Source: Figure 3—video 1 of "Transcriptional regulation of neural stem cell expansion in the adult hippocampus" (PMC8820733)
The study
The authors delete the transcription factor Klf9 in radial-glial neural stem cells (RGLs) of the adult mouse dentate gyrus and test its role in stem cell activation and division mode, using clonal analysis, intravital imaging and profiling of translated mRNAs.

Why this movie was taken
It is a narrated example of following individual RGLs in living, isoflurane-anaesthetised adult Gli1-CreERT2;Ai14 mice by two-photon imaging through a window over hippocampal CA1. Whether this mouse is Klf9+/+ or Klf9f/f is not stated. One tamoxifen dose sparsely switches on tdTomato in Gli1+ RGLs and all their descendants; astrocytes are occasionally labelled. The display is greyscale with labelled cells dark on a light background. For analysis, Z-stacks were sum-projected for each session. Sessions were daily from 2 to 6 days after tamoxifen, then about every 3 days. Printed labels run from Day 3 to Day 34, presumably days after tamoxifen; frames are not evenly spaced in time. Red arrows mark the cells being followed. Scale bar 50 µm.

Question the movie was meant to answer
Do the marked cells divide over the weeks, and if so, how do the resulting cells look and behave?

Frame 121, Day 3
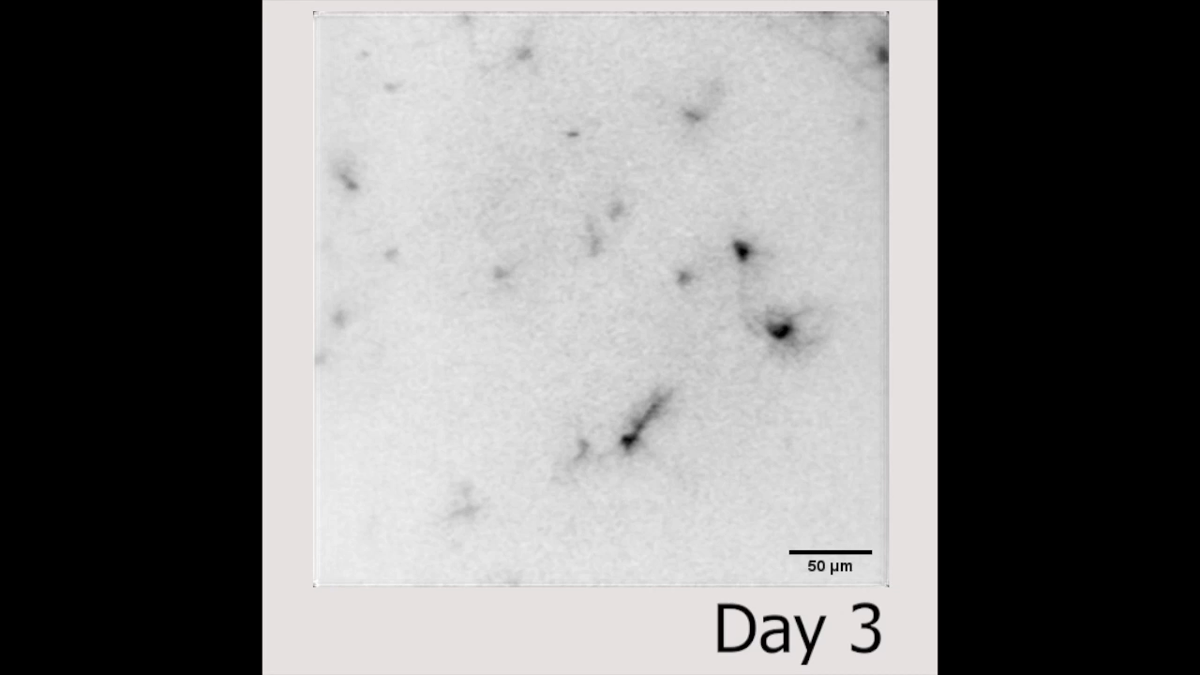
Radial-glial neural stem cells sit at the inner edge of the dentate granule cell layer, each sending a radial process through that layer to a fine arbor in the molecular layer. In the adult most are quiescent. Once activated, they can divide asymmetrically, keeping the stem cell and producing a neuronal progenitor or astrocyte, or symmetrically into two stem cells. Klf9 is under study as a possible brake on activation and on the expanding, symmetric mode. The opening title presents this animal as an example of asymmetric division, which is the authors' reading and still has to be tested against the cells. Because Cre recombination is permanent, tdTomato passes to every descendant, so a new labelled cell beside a marked one can reveal a division.

At Day 3, presumably after tamoxifen, sparse cells have recombined and accumulated tdTomato, and most stand far enough apart to follow individually. One extends a single thick process about 40 µm from its soma, as expected of a radial glial cell lying partly in the image plane. A strongly labelled neighbour has a compact soma within a halo of fine processes; this could be a radial cell seen end-on, its arbor projected around the soma, or an astrocyte. Another is compact with little visible arbor. Fainter cells may be deeper or still accumulating reporter. This is the baseline: one session cannot show whether any cell has divided.

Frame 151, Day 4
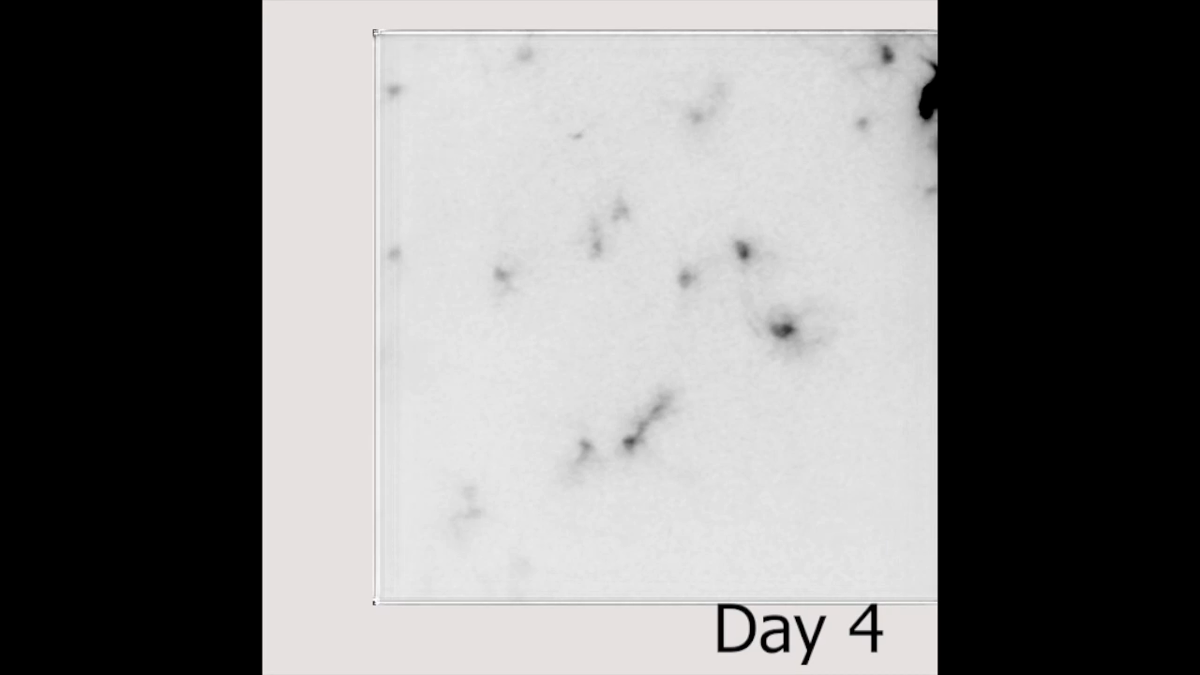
The marked radial cells appear to have spent this day without dividing. Each soma followed from Day 3 keeps its place relative to its neighbours, and none has gained a separate labelled partner. The radial glial cell still extends its process at the same angle and over about the same length, so its scaffold is stable, as expected if most of these cells are quiescent. A division within overlapping somata, or along the viewing axis, could still be hidden in the projection.

The strongest cells look paler, but stable tdTomato should not drain away in a day; a different display scale is more likely. Against that general paling, several weak cells hold or gain signal, including the one beside the radial cell, probably because recombined cells are still accumulating reporter, though sampling depth could contribute. The intensely labelled structure at the edge lies in tissue outside the Day 3 field, so it is not evidence of new growth, and its identity is unclear.

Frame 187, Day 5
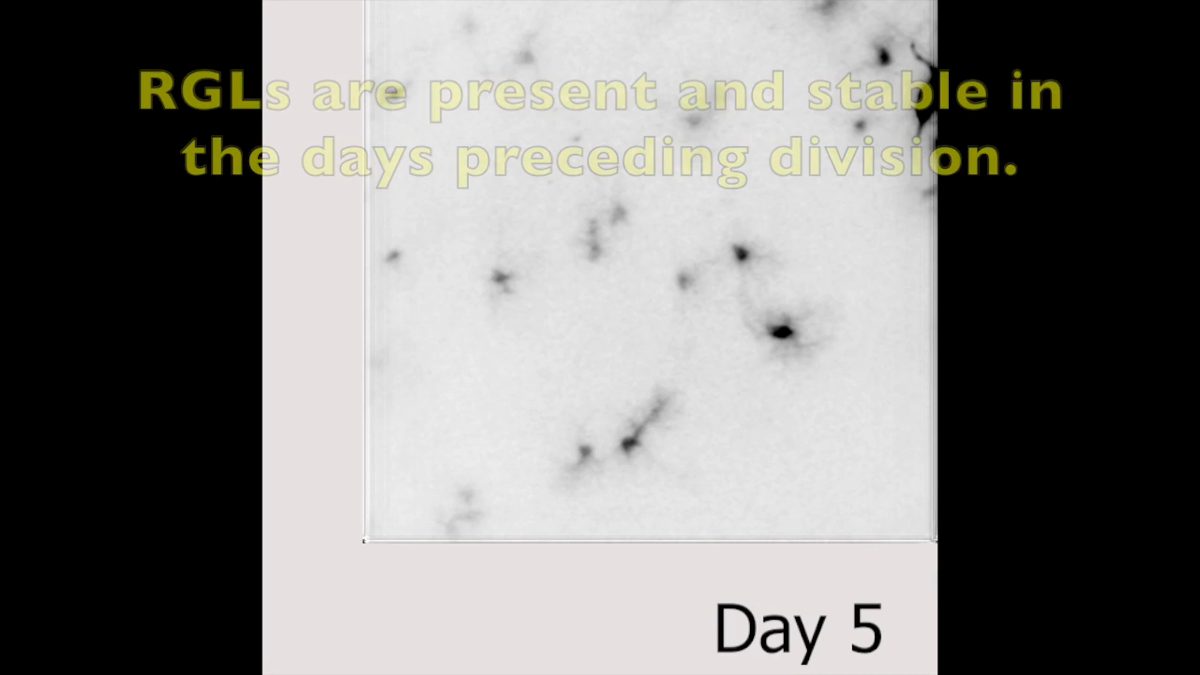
The marked cells pass another day with no visible division. Each soma keeps its place among its neighbours with no separate labelled partner, and the radial glial cell still holds its thick process at the same angle and length. The authors' caption likewise describes the stem cells as stable before dividing. Stable anatomy does not prove quiescence, though: tdTomato reports lineage, not cell-cycle state, so a cell leaving quiescence or copying its DNA could look just like this until its daughters separate.

Nearly all the strong cells, and several weak ones, now show more signal, reversing the Day 4 paling. That supports a change in imaging or display rather than reporter loss; continued tdTomato accumulation may add to it but cannot be separated here. The soma with the halo of fine processes is now so intense that internal detail is lost, so a tightly apposed daughter there could be missed. The structure at the field's edge shows branched, tapering extensions, suggesting labelled cells, but their type remains uncertain.

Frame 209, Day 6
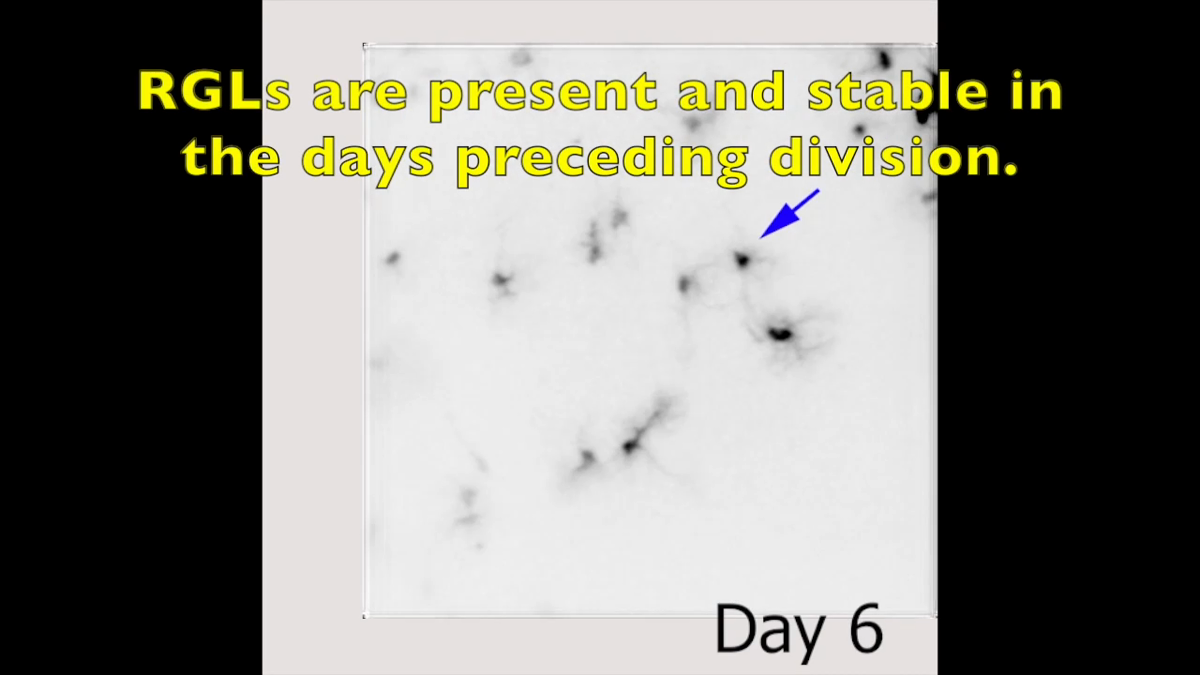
The labelled cells pass another day without a clear division, and the arrow now singles out a compact cell between a fainter neighbour and the strongly labelled cell. Its single soma has kept its place from Day 5, with no separate partner, matching the caption's description of a stable stem cell before division.

Fine processes now stand out around this soma, correcting the Day 3 impression of little arbor. A radial cell seen nearly end-on could look like this, but its process type is not resolved. The angled radial cell keeps its main process, and thin extensions leave the other side of its soma. Because fine detail sharpens in many cells at once against a cleaner background, better imaging is likelier than coordinated outgrowth.

The strongly labelled soma now looks notched. A tightly apposed daughter is possible, but so are a process base or an overlapping cell, so division cannot be called. Cell-cycle entry would remain invisible to tdTomato.

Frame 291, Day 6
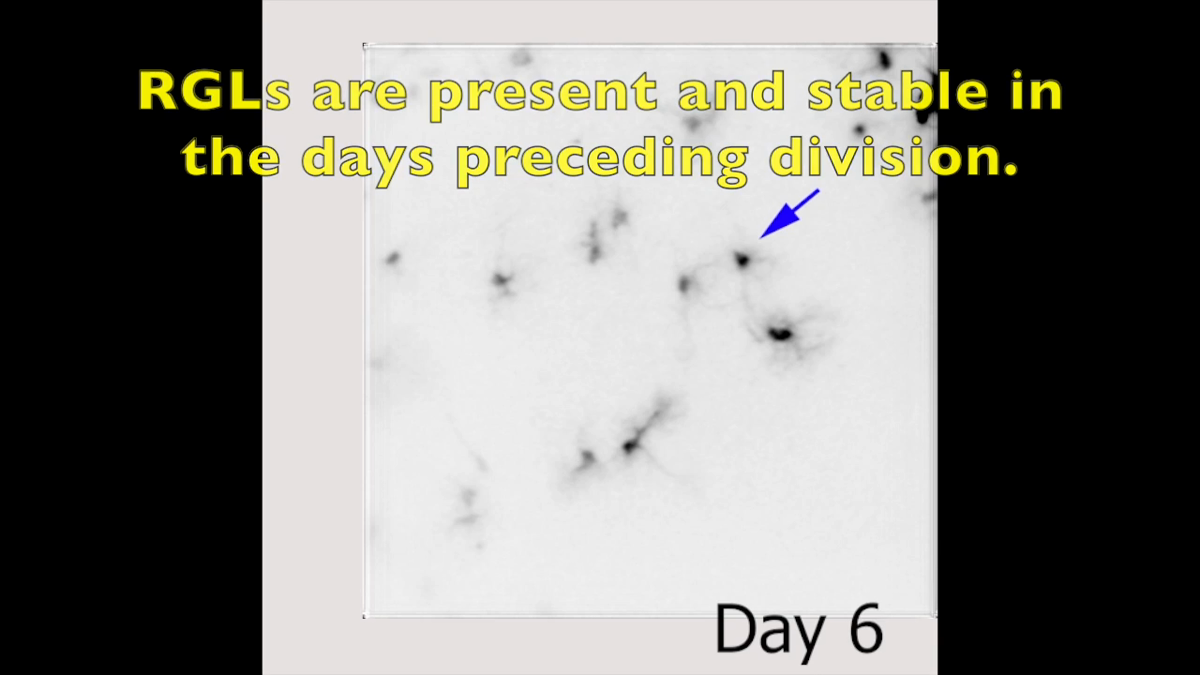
No biological time passes here: the movie holds the same Day 6 session, and every labelled soma and process is unchanged. The notch in the strongly labelled soma therefore persists only because it is the same image, which adds no support for a hidden daughter cell.

What the record does show is that the arrowed cell has been a single, settled soma in every session since Day 3. The caption implies that this cell goes on to divide, so the authors probably chose it knowing the outcome. If so, it spent at least these three days without a visible division, either quiescent or preparing to divide, which tdTomato cannot distinguish. This baseline matters because a new labelled soma beside it would be easier to attribute to division than to late reporter expression, although migration of a labelled neighbour would still need to be excluded.

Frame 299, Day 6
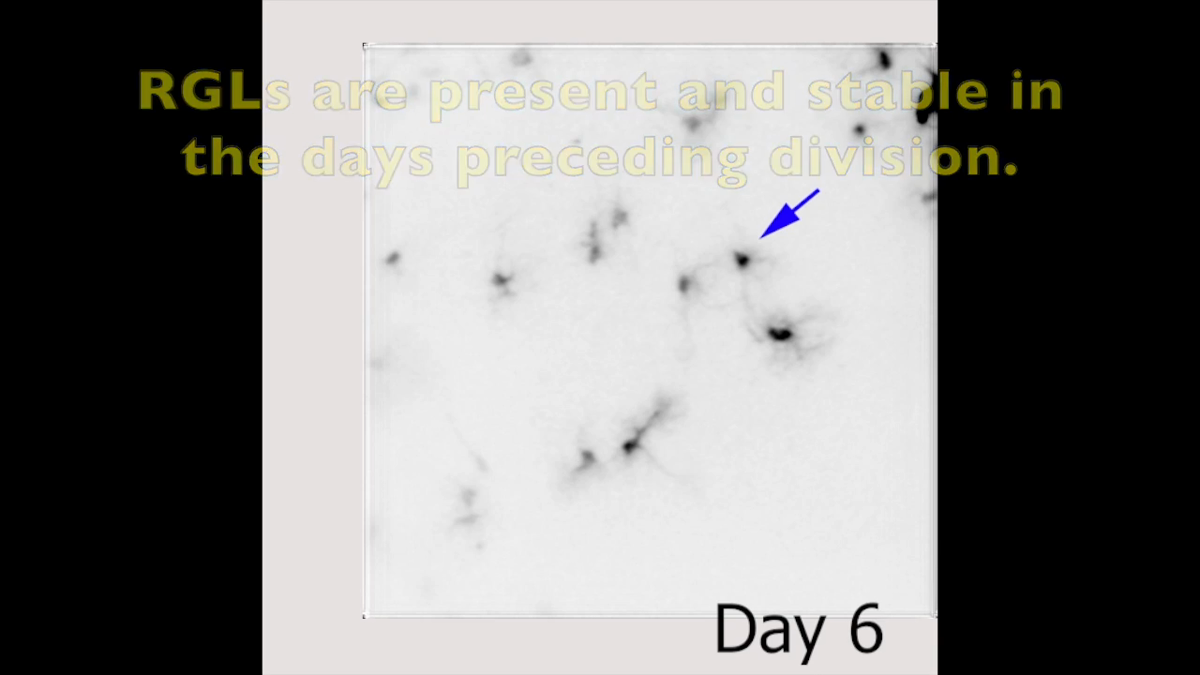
The stem cells have not advanced in time: this is still the Day 6 session, and the arrowed cell remains a single soma between its fainter neighbour and the strongly labelled cell. The unchanged labelled cells therefore add no evidence about quiescence, cell-cycle entry or division.

Day 6 is the last of the daily sessions; later ones come about every three days. In intravital imaging of the same Gli1-targeted lineage in young adult mice, non-radial progenitors divided again after about 1.4 days on average, whereas radial stem cells took about 10 days, with wide spread [PMC10154232]. A stem cell division followed by one or more divisions of its progenitor daughters, or the death of a daughter, could therefore fit between two sessions. If the arrowed cell next appears with labelled partners, their number would give a net outcome rather than a full count of divisions.

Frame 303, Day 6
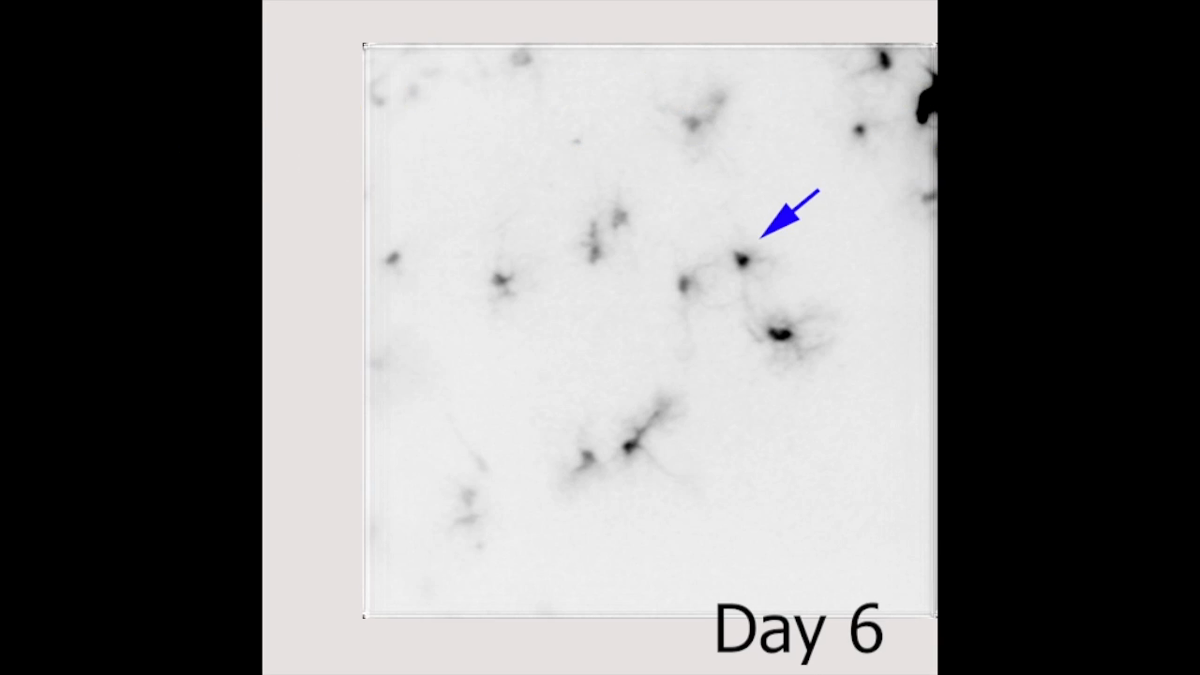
The stem cells have not moved on in time: this is still the Day 6 session, and the arrowed cell is the same single soma with its fine processes, so nothing new can be said about its activation or division.

With the caption gone, a paler labelled cell with short branches can be seen clearly, farther from the tracked group. It was already there under the text, so it is neither a newborn cell nor a late-recombining one.

The arrowed cell's two nearest labelled neighbours both lie several soma widths away. In other work, newborn progenitors usually start out beside the mother stem cell and move mostly short distances along the subgranular zone. A labelled soma touching the arrowed cell at the next session would therefore probably be its daughter, especially if both neighbours were still in place.

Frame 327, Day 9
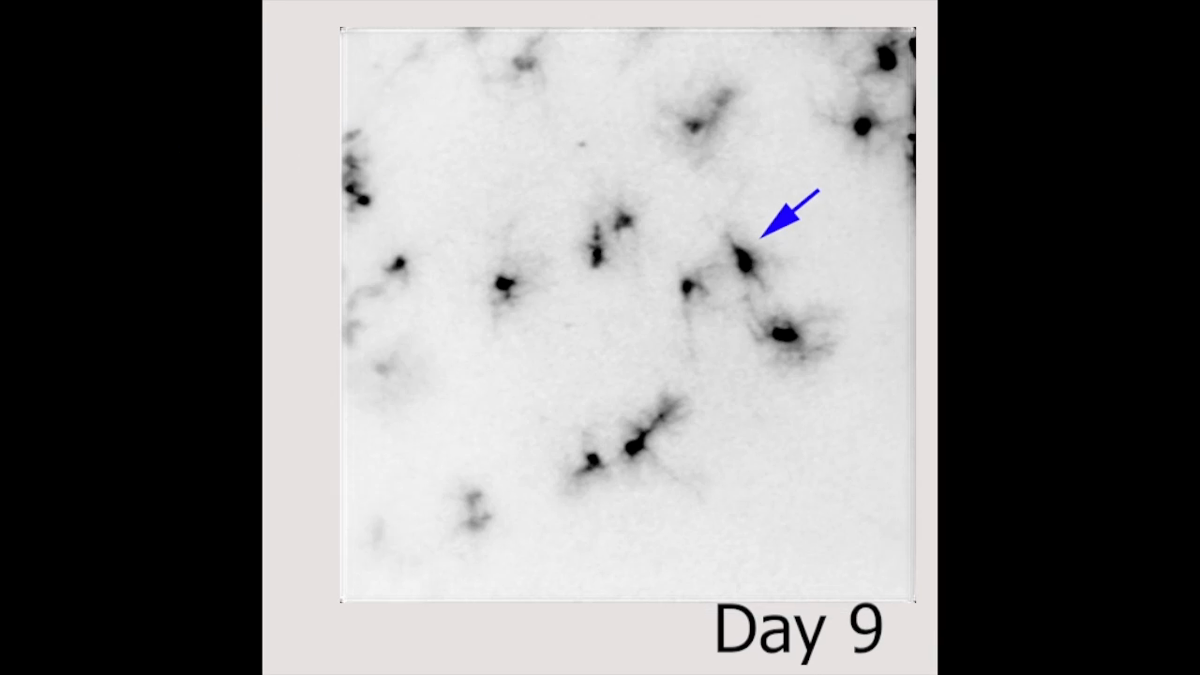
The arrowed cell may be entering or passing through a division, but Day 9 does not yet show two cells. Over these three days its compact soma has lengthened from about 7 to 16 µm, tapering into a process at one end and fine branches at the other, while both neighbours keep their places. Two daughters still pressed together could produce this outline, as could a soma enlarging before mitosis or a thick process base merging with the soma.

Nearly every labelled cell is stronger, so higher gain or further tdTomato accumulation could exaggerate the enlargement. However, the arrowed outline has grown nearly fourfold in area against about twofold for the haloed cell and about a third for the fainter neighbour, which makes a change in the arrowed cell itself plausible. Its core is saturated, so a boundary between daughters would not show.

The angled radial cell keeps its scaffold and shows no separate partner. The haloed soma's notch is lost in the same saturation, so a hidden daughter there can be neither supported nor excluded. The bright cluster at the opposite edge of the field sits where Day 3 showed a fainter, diffuse labelled cell. That cell may have gained progeny, but the site was outside the field on Days 4–6 and the signal is now much stronger, so this cannot be decided.

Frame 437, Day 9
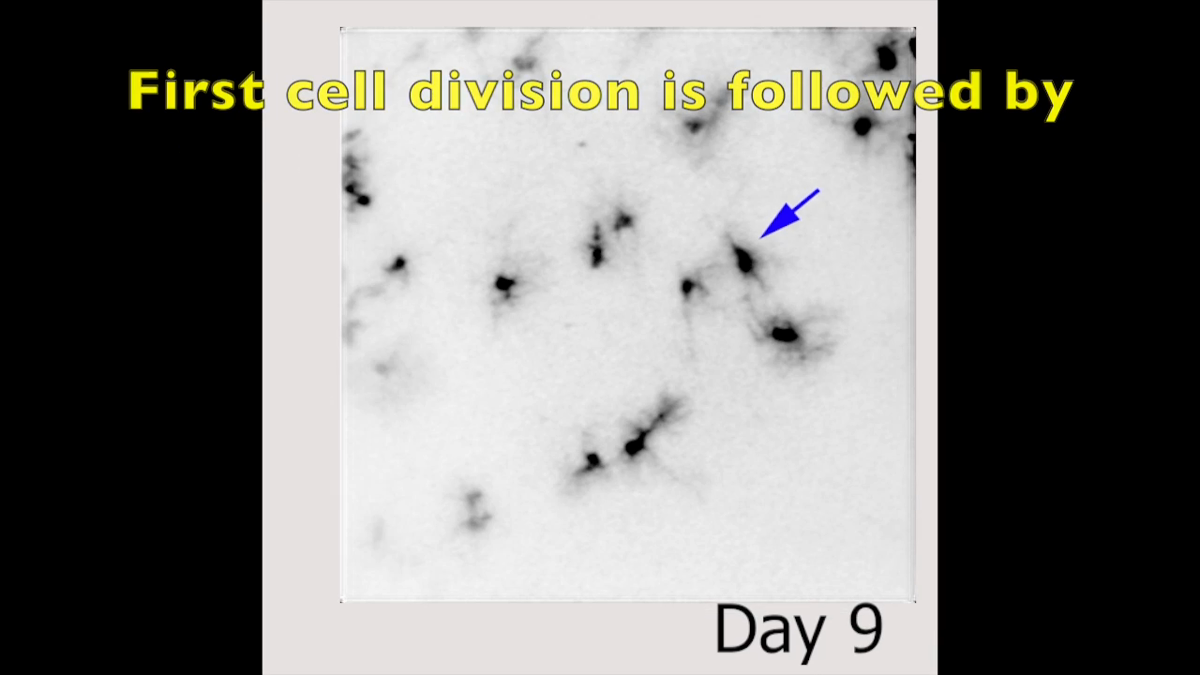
The stem cells have not moved on in time: this is the same Day 9 session, and the arrowed cell keeps its single, elongated outline. What is new is the authors' caption, "First cell division is followed by". The sentence is unfinished, so it could mean that this cell has divided since Day 6 or introduce a division still to be shown.

Two daughters pressed together therefore remain possible rather than established. The lack of a boundary between them counts for little, because the soma's core is saturated. In other dividing cells mitosis lasts roughly an hour, so one session is much likelier to catch daughters afterwards than the act itself. If this is such a pair, the cell left quiescence and copied its DNA within or shortly before the three-day gap.

The daughters' fates would remain open. tdTomato would mark a renewed stem cell, a neuronal progenitor and an astrocyte alike, so their later shape, position and further divisions must distinguish them.

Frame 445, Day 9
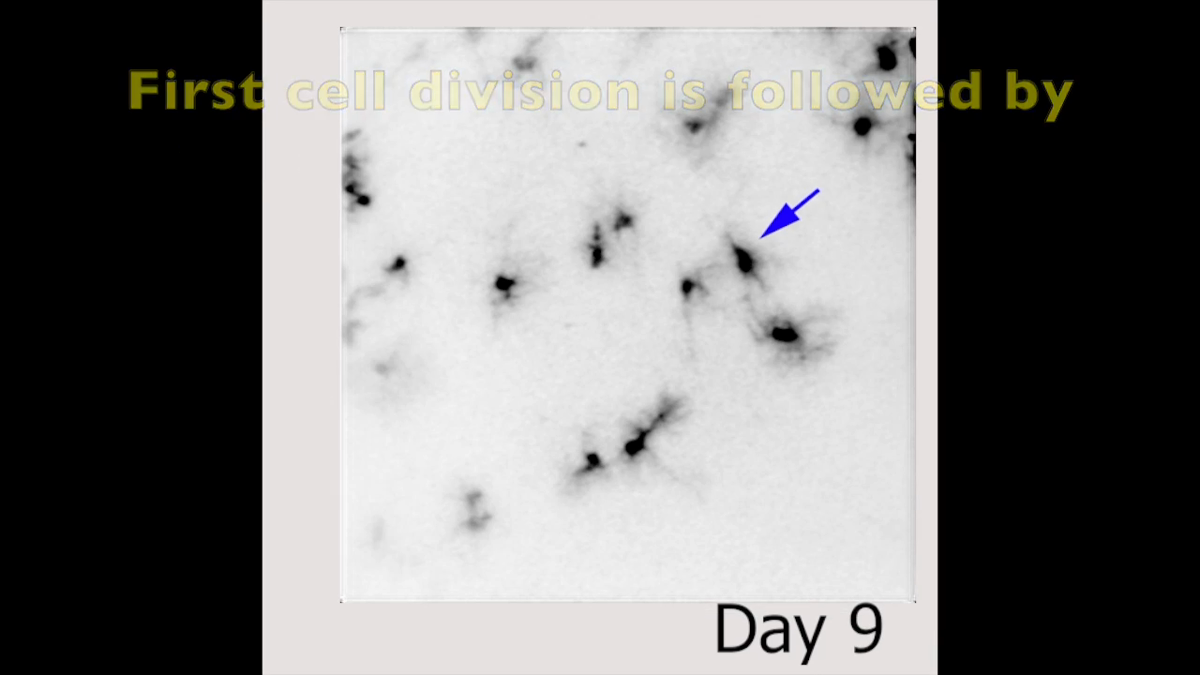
The stem cells have not advanced in time: this is the same Day 9 session, and the arrowed cell is still one elongated body with its tapering process and fine branches.

The persistence of those processes does not rule out a recent division. In other work, radial glial cells can keep their radial process through mitosis, and one daughter often inherits it. If this cell has divided, at least one daughter has probably kept that scaffold. A partner without a radial process would then suggest an asymmetric division, as the authors' opening title proposes, whereas two process-bearing cells would fit a symmetric one. In the authors' companion example of symmetric division, both daughters have radial processes, stay beside the original cell for at least six days and do not divide again. Rapid further divisions and dispersal here would therefore argue against that mode. A new process may take days to grow, so shape alone would not settle fate.

